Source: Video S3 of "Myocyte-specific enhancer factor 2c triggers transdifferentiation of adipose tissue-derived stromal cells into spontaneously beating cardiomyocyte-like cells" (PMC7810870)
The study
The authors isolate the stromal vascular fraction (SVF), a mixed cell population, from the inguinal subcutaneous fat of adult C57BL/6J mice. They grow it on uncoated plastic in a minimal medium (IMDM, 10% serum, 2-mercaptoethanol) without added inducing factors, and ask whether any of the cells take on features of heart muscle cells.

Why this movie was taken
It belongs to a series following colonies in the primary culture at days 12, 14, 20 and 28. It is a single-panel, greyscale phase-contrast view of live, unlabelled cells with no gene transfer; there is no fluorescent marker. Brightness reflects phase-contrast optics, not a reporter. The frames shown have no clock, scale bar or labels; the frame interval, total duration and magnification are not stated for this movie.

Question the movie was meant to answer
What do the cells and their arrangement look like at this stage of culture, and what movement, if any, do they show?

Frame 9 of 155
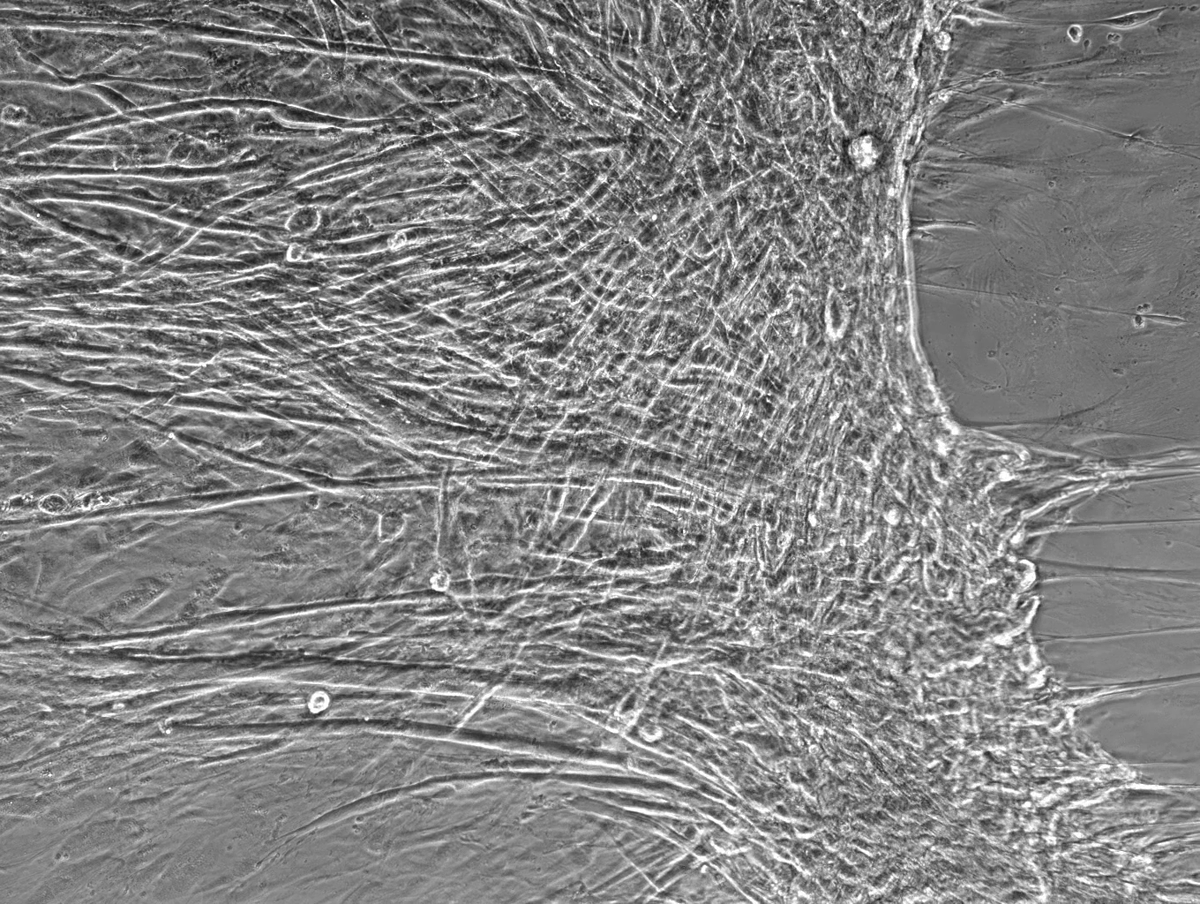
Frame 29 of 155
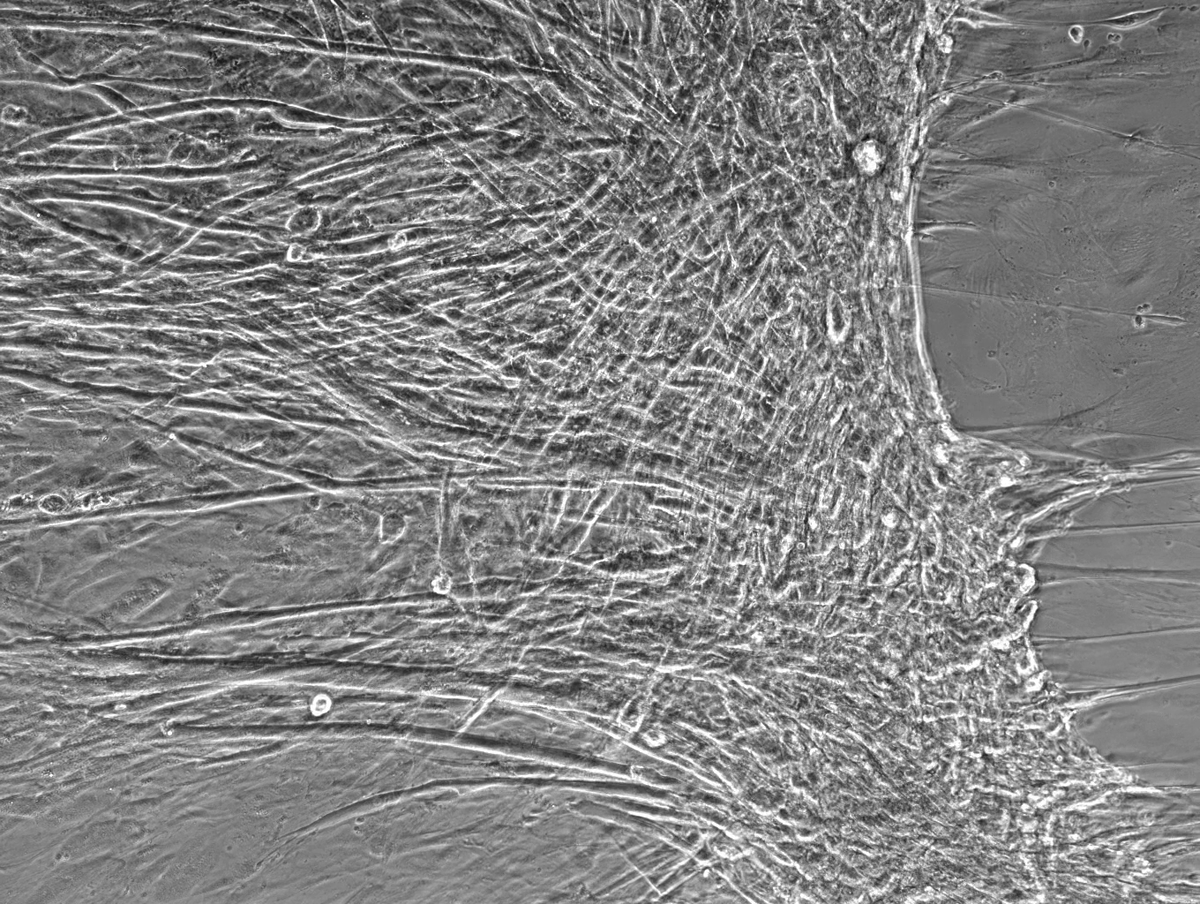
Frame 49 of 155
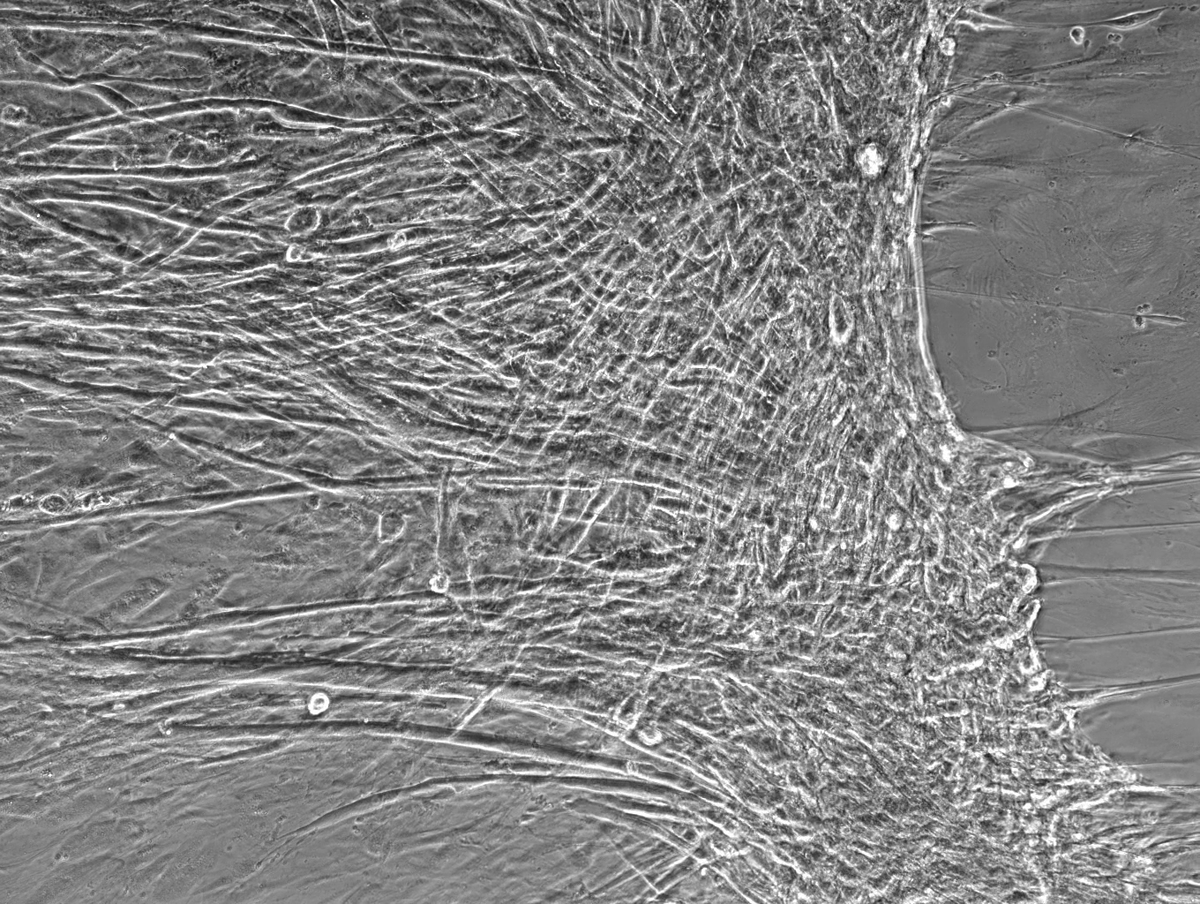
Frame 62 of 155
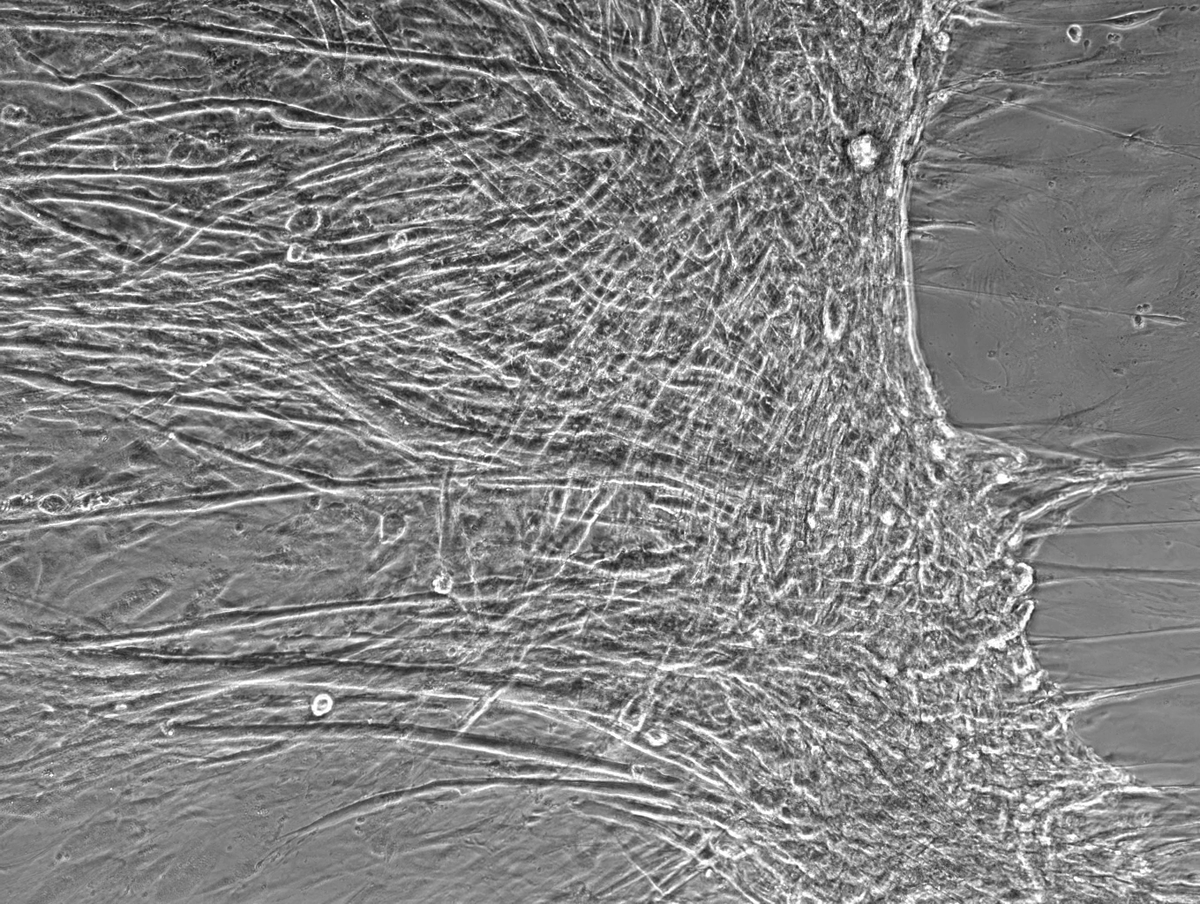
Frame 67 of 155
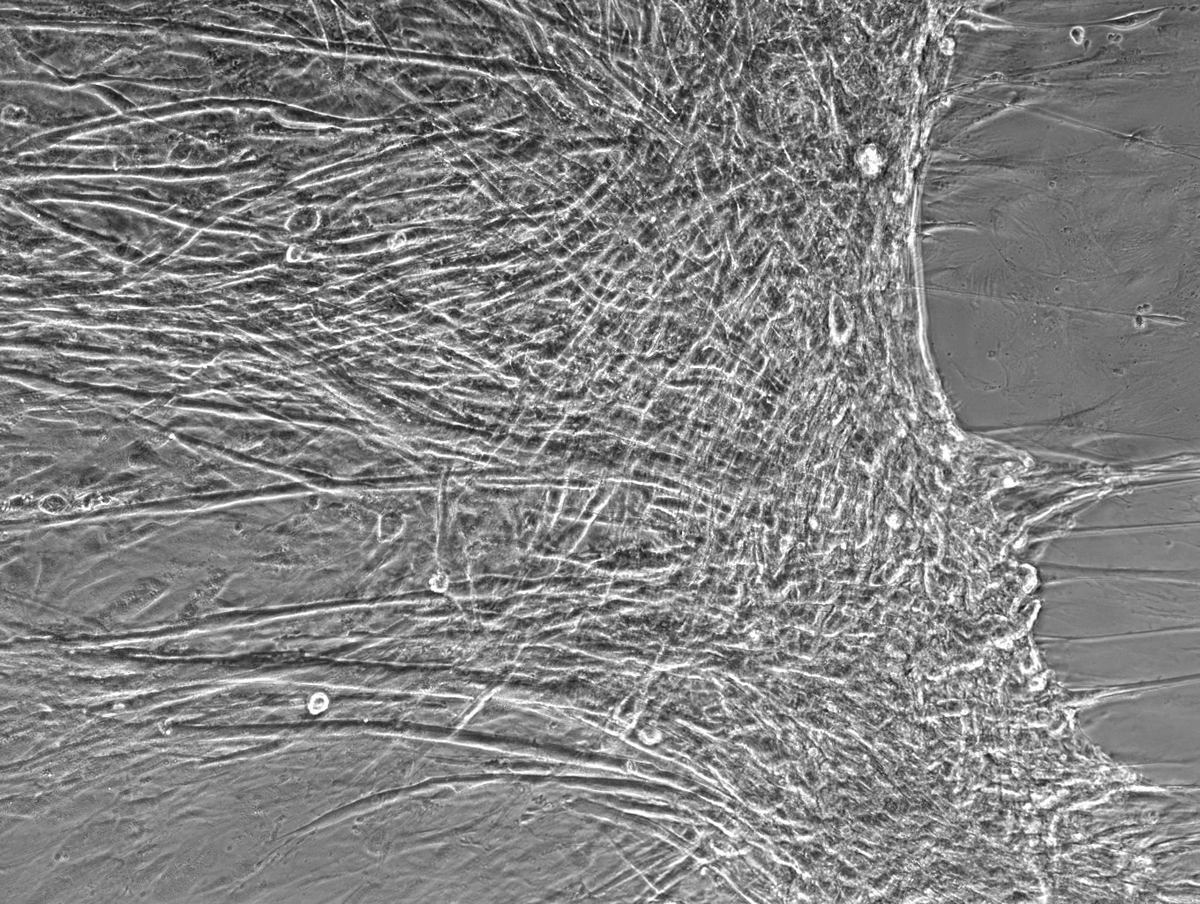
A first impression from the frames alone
Each beat has a fixed order: the free-border tissue moves first and the lower sheet closes about one frame later. Seen (notes, frame by frame): in the pulls examined closely, tissue at the free border moves inward and along the edge, then the lower margin and lower bundles draw together about one frame later. Frame 154 shows the leading phase alone. The order fits a stable initiation site with spread of activation, but also slack tissue that tightens late, or a wave in a viscoelastic sheet. A repeatable lead site in an uninduced fat-derived culture would suggest a local pacemaker region. The cause is inference, because the delay is close to the sampling limit and calcium was not imaged.

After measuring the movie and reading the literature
One corner of a beating sheet contracts first
In one sheet of spontaneously beating cells grown from mouse fat, the upper-right tissue moved before the lower tissue in 17 of 18 measurable beats, while a bundle at the upper left stayed nearly still in 12 of 19 beats and moved between others.

What cannot be tested comes first: without calcium or voltage, gap-junction block or cutting, this movie cannot show a pacemaker or conduction, and none of four other opened movies shows a clear copy of the order.

What is seen is a repeated order of movement in one day-20 colony. Upper-right tissue, including the free concave border, reached half of its movement before the lower margin, lower bundles and mid bundles in 17 of 18 measurable beats. The exception was essentially one frame wide. In nine lead-only frames the border was at 0.45-0.97 of its peak and the lower bundles near or slightly below rest. Beats move tissue 5-12 px against 0.1 px noise.

The first reader's wording needs narrowing. The lag of the lower bundles was about one frame in 9 of 18 beats and shorter in the rest, and frame 62 shows no split. The earliest tissue was usually the inner top-right sheet, ahead of the border in 15 of 18 beats, and it runs out of view. The order also does not cover the whole field. Upper-left bundles moved less than 1 px in 12 of 19 sheet beats, and moved 2-3 px while the sheet rested, as at frames 15-18 and 132-133. The close-up MOESM5 does not confirm a second rhythm.

The likeliest cause, about 60%, is excitation entering from the upper right followed by active contraction below. Relaxation of the lower bundles was late in 18 of 18 beats, and composites show lower regions turning by 68-100 degrees and a separate zone of shortening in the next frame. Against it, the lower bundles were pre-stretched along their own axis in only 5 of 9 lead frames, and weak shortening was already present near the centre. A region that is excited together but contracts later is the main rival, since motion and electrical order can differ in hiPSC sheets. Tearing is unlikely because regions in the same rows differ.

The paper, in the text and Figs 1, 2 and 4 that I opened, calls clusters synchronised from five calcium traces and maps no timing; Fig. 1c leaves out the lead region. Restricted initiation sites are known in heart-cell monolayers, and fat-derived clusters are known to beat only partly in synchrony. This is therefore a new case of a known kind, in one colony. The upper-left bundle is the less expected part.

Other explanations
1. Near-simultaneous excitation with a longer excitation-to-contraction delay in the lower sheet; about 22%. For: in hiPSC sheets contraction began at sites that did not match electrical order. Against, weakly: half-widths are alike (B 3.14, D 3.02 frames, first 9 beats), so the twitch is shifted rather than slowed. A pure delay is not excluded.
2. Stretch-triggered contraction of the lower sheet by the leader; about 8%. For: lower tissue shifts 1-2 px toward the leader in the lead composite. Against: backward movement of D in only 5 of 9 lead frames.
3. Slack or viscoelastic wave with one active region; about 8%. For: lower tissue moves a little in lead frames. Against: turn of 68-100 degrees and separate lower-right shortening, both composite measures.
4. Frame tearing, readout or compression; about 2%. Against: in the same rows (y 280-320) the right border is at 0.9-1.0 and left-centre bundles at 0.2-0.4; empty dish noise is about 0.1 px. Uneven frame spacing could change the size of a delay but not reverse the regional order within a frame. Whether the late shortening of lag is uneven spacing or truly faster beating was not settled.
For the upper-left bundles: a locally uncoupled rhythm, or intermittent response plus extra local beats; the movie cannot separate these.

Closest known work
Nearest: PMC7511828 (opened passages). Same: contraction order in a spontaneously beating sheet from phase-contrast motion vectors, with electrical spread from one region. Differs: human iPSC sheets with electrodes; spontaneous contraction began at multiple sites. Left as new here: a repeated motion order in one uninduced mouse fat-derived colony, and an upper-left bundle that does not follow it.
PMC4452796 (opened passages): neonatal rat monolayers, calcium; mean 1.3 initiation sites on glass, 2.8 on PDMS, and changes of the driving site. Same: few restricted origins and shifts between them. Differs: heart cells, calcium mapping.
PMC5290532 (opened passages): rat fat SVF; calcium waves of newly beating single cells independent of each other. Same tissue source; no sheet order in the passages read.
PMC4206990 (opened passages): mouse fat SVF clusters; thick tubes beat 'in part in a synchronous way'. Same tissue source and already implies partial asynchrony; no spatial order in the passages read.
PMC9541716 (abstract only): mouse cardiomyocyte cultures, force and beat variability.

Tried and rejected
Whole-image difference: too coarse. Automatic beat starts by walking back from the peak missed steep rises; half-rise times used instead. Global cross-correlation lags agree in sign (0.65-0.9, then 0.3-0.5 frame) but are blurred by sampling. Tearing: rejected by same-row comparison. Calcium movie: held frames, unusable. Consistent pre-stretch of the lower bundles: not supported, 5 of 9. Two rhythms in MOESM5: not confirmed; upper bundle and lower right correlate at 0.95, though small secondary events occur elsewhere in that field. Empty-dish signal correlates with beats (-0.85, -0.75) but total noise is about 0.1 px. Areal strain near the free edge mixes moving tissue with still dish and was not interpreted. MOESM7 was tracked to whole pixels only.

